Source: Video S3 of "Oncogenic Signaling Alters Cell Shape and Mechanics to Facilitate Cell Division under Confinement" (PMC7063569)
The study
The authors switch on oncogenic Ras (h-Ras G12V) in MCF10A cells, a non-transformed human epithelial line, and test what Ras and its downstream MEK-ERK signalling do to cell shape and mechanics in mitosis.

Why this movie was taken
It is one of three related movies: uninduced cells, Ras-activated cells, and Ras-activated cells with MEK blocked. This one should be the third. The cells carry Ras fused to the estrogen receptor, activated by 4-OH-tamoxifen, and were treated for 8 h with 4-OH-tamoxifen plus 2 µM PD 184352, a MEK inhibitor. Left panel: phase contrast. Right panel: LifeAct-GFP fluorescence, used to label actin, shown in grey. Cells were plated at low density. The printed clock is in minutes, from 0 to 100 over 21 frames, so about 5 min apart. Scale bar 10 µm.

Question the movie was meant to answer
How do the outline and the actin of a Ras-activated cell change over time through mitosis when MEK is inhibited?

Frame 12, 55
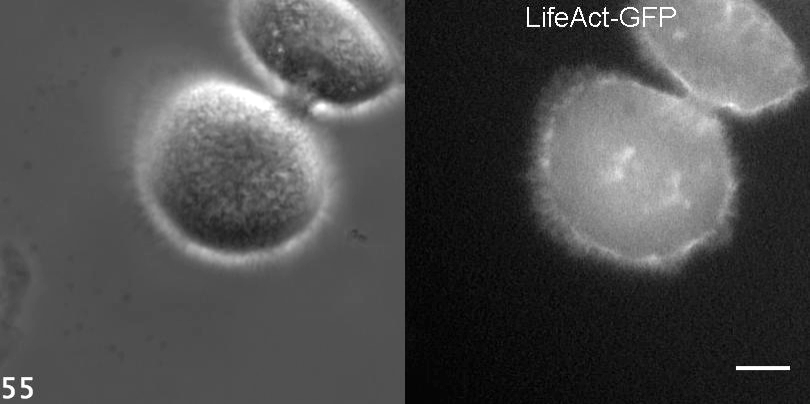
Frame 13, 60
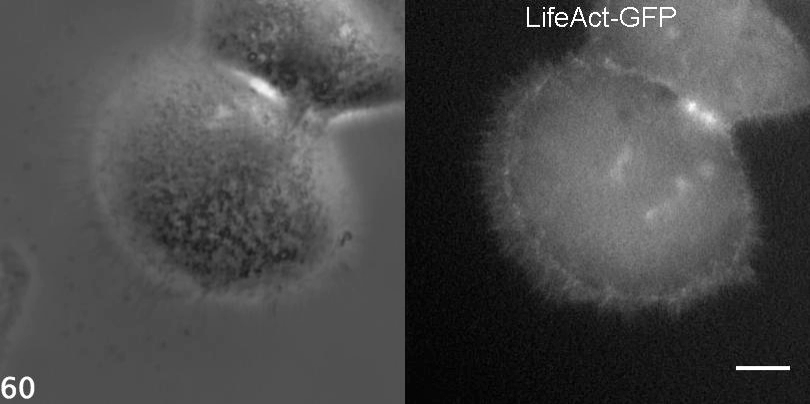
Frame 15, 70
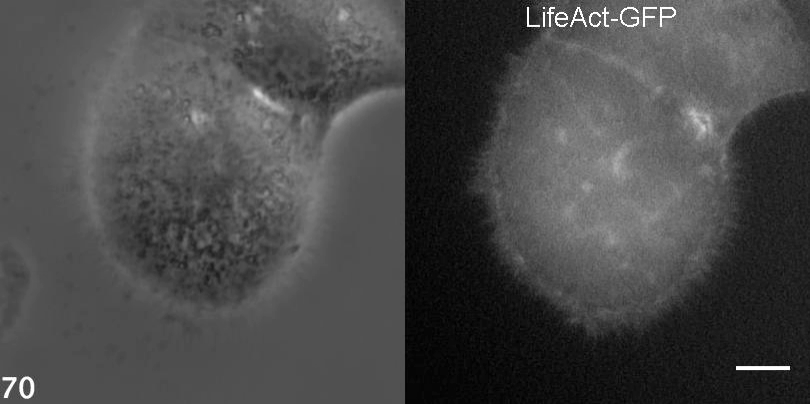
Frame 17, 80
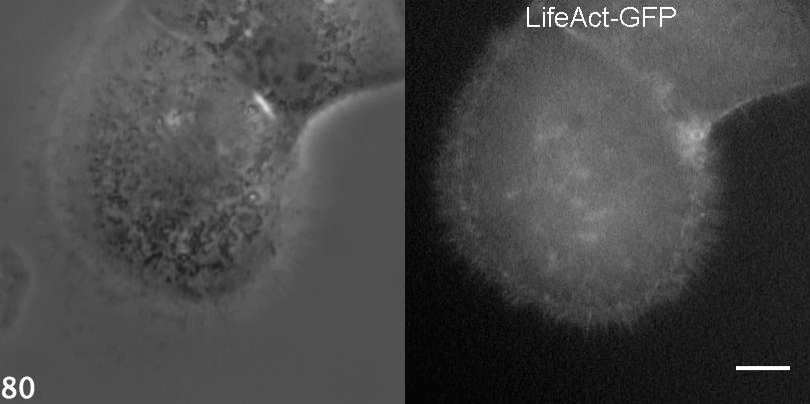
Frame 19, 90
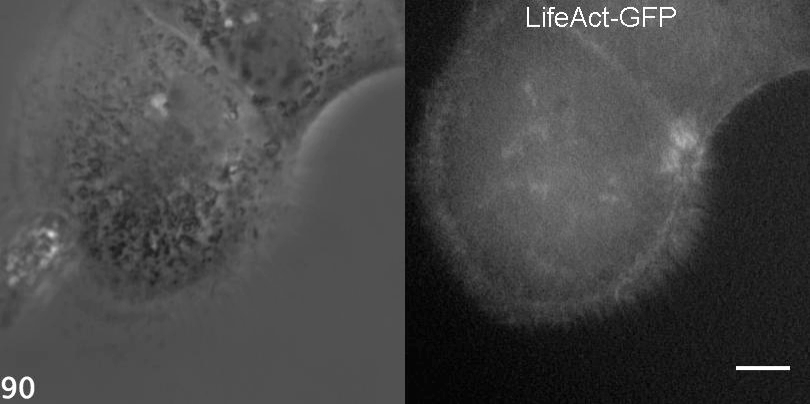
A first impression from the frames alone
An actin focus born at the bridge lasts about 40 min, looks ring-like at clock 80, and ends up inside the margin: possibly an actin-coated midbody remnant. Seen: a LifeAct line beside the bridge at 55 becomes a bright 8-9 µm strip at 60, then compacts. At 80 it includes a small ring with a darker core, roughly 2 µm across by eye in the close-up. At 85-90 it shows several foci with radiating filaments. At 95-100 it is a discrete object several micrometres inside the free margin, in line with the contact. Known from other cells: midbody remnants can be retained or engulfed after abscission and surrounded by F-actin. Inference: a midbody-associated actin structure would explain the origin, long life, hollow look and inward shift together. Alternatives: ring remnants, a junction terminus, or a podosome-like rosette. The margin may also simply have advanced past a stationary focus.

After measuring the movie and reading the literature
Lasting actin patch where sister cells separated
After this one cell divided, a bright actin patch stayed for about 40 minutes near where the two sister cells had last been joined; actin is also bright around the bridge in the paper's two other movies, and nothing in the images shows that this patch wraps a midbody remnant.

The test that would decide this finding, a midbody and junction label imaged with the actin, cannot be run on these movies. The midbody reading is therefore untested, and what follows rests on one division.

When the MEK-inhibited cell finished furrowing, its daughters stayed in contact and flattened. At the end of their new contact, near the notch, LifeAct was about twice as bright as the surrounding cell in 9 of 9 frames from clock 60 to 100, and was the brightest local object in all nine. The first reader was right about this and about the 8 µm strip at 60. Drift and clipping do not explain it. It was not alone: other interior patches passed the same threshold in 5 of 9 frames, one nearly as bright at 95.

Three parts are weaker. The origin at 55 is inferred across one 5-min gap. The ring at 80 is a marginal feature of one frame, with no tracked successor. The inward shift is not a steady movement: the patch lay 8.3 µm inside the margin at 60, about 5 µm at 75-85, and 9.8 µm at 100. In the two intervals where cell motion could be measured, it moved roughly with the cell body.

Actin around the bridge is seen in 2 of 2 other movies. In the uninduced control, bright patches sit in each daughter at the two ends of a visible bridge, and the signal falls to background between them, until the bridge leaves the frame. The Ras-activated movie has a bright bridge zone that becomes faint and diffuse. So bridge-side actin does not require MEK inhibition. Fixed HeLa cells likewise show F-actin and Arp2/3 in the cortex facing the bridge. I infer that here the same kind of actin, or a nascent sister junction, persists at a contact that never opened. Against this, the lobes at 60 lie along the contact and not across it, and the patch spreads into several foci at 80-90.

A midbody remnant with actin around it stays possible. Actin rosettes and coats on labelled midbodies are known in HeLa. Here no midbody was followed, and the cluster is 4-10 µm. A dark-rimmed phase body lies near it at 90-95, but the panels could not be registered well enough to say whether they coincide.

The paper studies mitotic rounding. All five main figures were opened; only Fig. 2 shows this experiment, and its montage stops around division. Text and supplements searched do not mention this actin. The patch is real and probably ordinary; its cause and identity are undetermined.

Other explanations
(1) Actin-coated or engulfing midbody remnant, about 15%. For: place, long life, multiple foci; actin rosettes at midbody uptake are known (PMC6639393). Against: no midbody could be followed in phase, though one is plain in the control; cluster 4-10 µm; ring marginal in 1 frame. Unresolved: a dark-rimmed phase body about 2 µm lies near the focus at 90-95; panel registration gave vertical offsets from about 2 to over 15 px, so co-location cannot be accepted or excluded. (2) Rosette, adhesion or ruffle cluster not tied to the bridge, about 15%: other interior patches pass the same threshold in 5 of 9 frames and strands radiate at 85-90; but the focus is the brightest object in 9 of 9 and keeps to the contact's end. (3) Thickness or overlap of the sisters in widefield, about 7%: no membrane or volume marker, so not excluded; structured strands, and control patches lying on single cells, argue against it as the sole cause. (4) Actin patch on a chromatin bridge, about 1%: no DNA label. Drift and clipping excluded.

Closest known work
Nearest for the preferred reading: PMC2527559 (opened, passages): HeLa, fixed; F-actin with Arp2/3 in the cortex facing the bridge, Arp2/3 not in the midbody. Left as new: a live 40-min record in one pair of contacting MCF10A sisters. Nearest for the reader's idea: PMC6639393 (opened, passages): HeLa LifeAct-mCherry fed purified GFP midbodies, actin rosettes at uptake and dynamic asymmetric coats or tails; it had a midbody label, this movie has none. PMC4976216 (opened, passages): MDCK in 3D, Rac1-WAVE-Arp3 and actin increase around the midbody at the lumen site. PMC10908825 (opened, passages): transient branched F-actin at the HeLa abscission site, smaller scale. PMC9730121 (opened, passages): review, bridge tension and new sister junctions. PMC3268111 (opened, passages): activated MEK2 at the midbody ring, hDlg shown in MCF10A; no actin focus. PMC12940321 (search abstract only, not opened): actin patches at the canal base with chromatin bridges.

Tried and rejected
Ring detector with flat-cell null, noise surrogates and synthetic ring: marginal in 1 frame, not persistent. Phase-LifeAct registration by gradient correlation and outline fit: inconsistent, no co-location claimed. Edge distances in a check used too low a threshold and were replaced by half-maximum values. Body-motion correlation usable only for the last two intervals. Uniqueness of the focus: brightest in 9 of 9 frames, but other patches in 5 of 9. A MEK-specific effect is not supported: bridge actin is in 2 of 2 other movies, though with one cell per condition a difference in amount or duration cannot be tested.

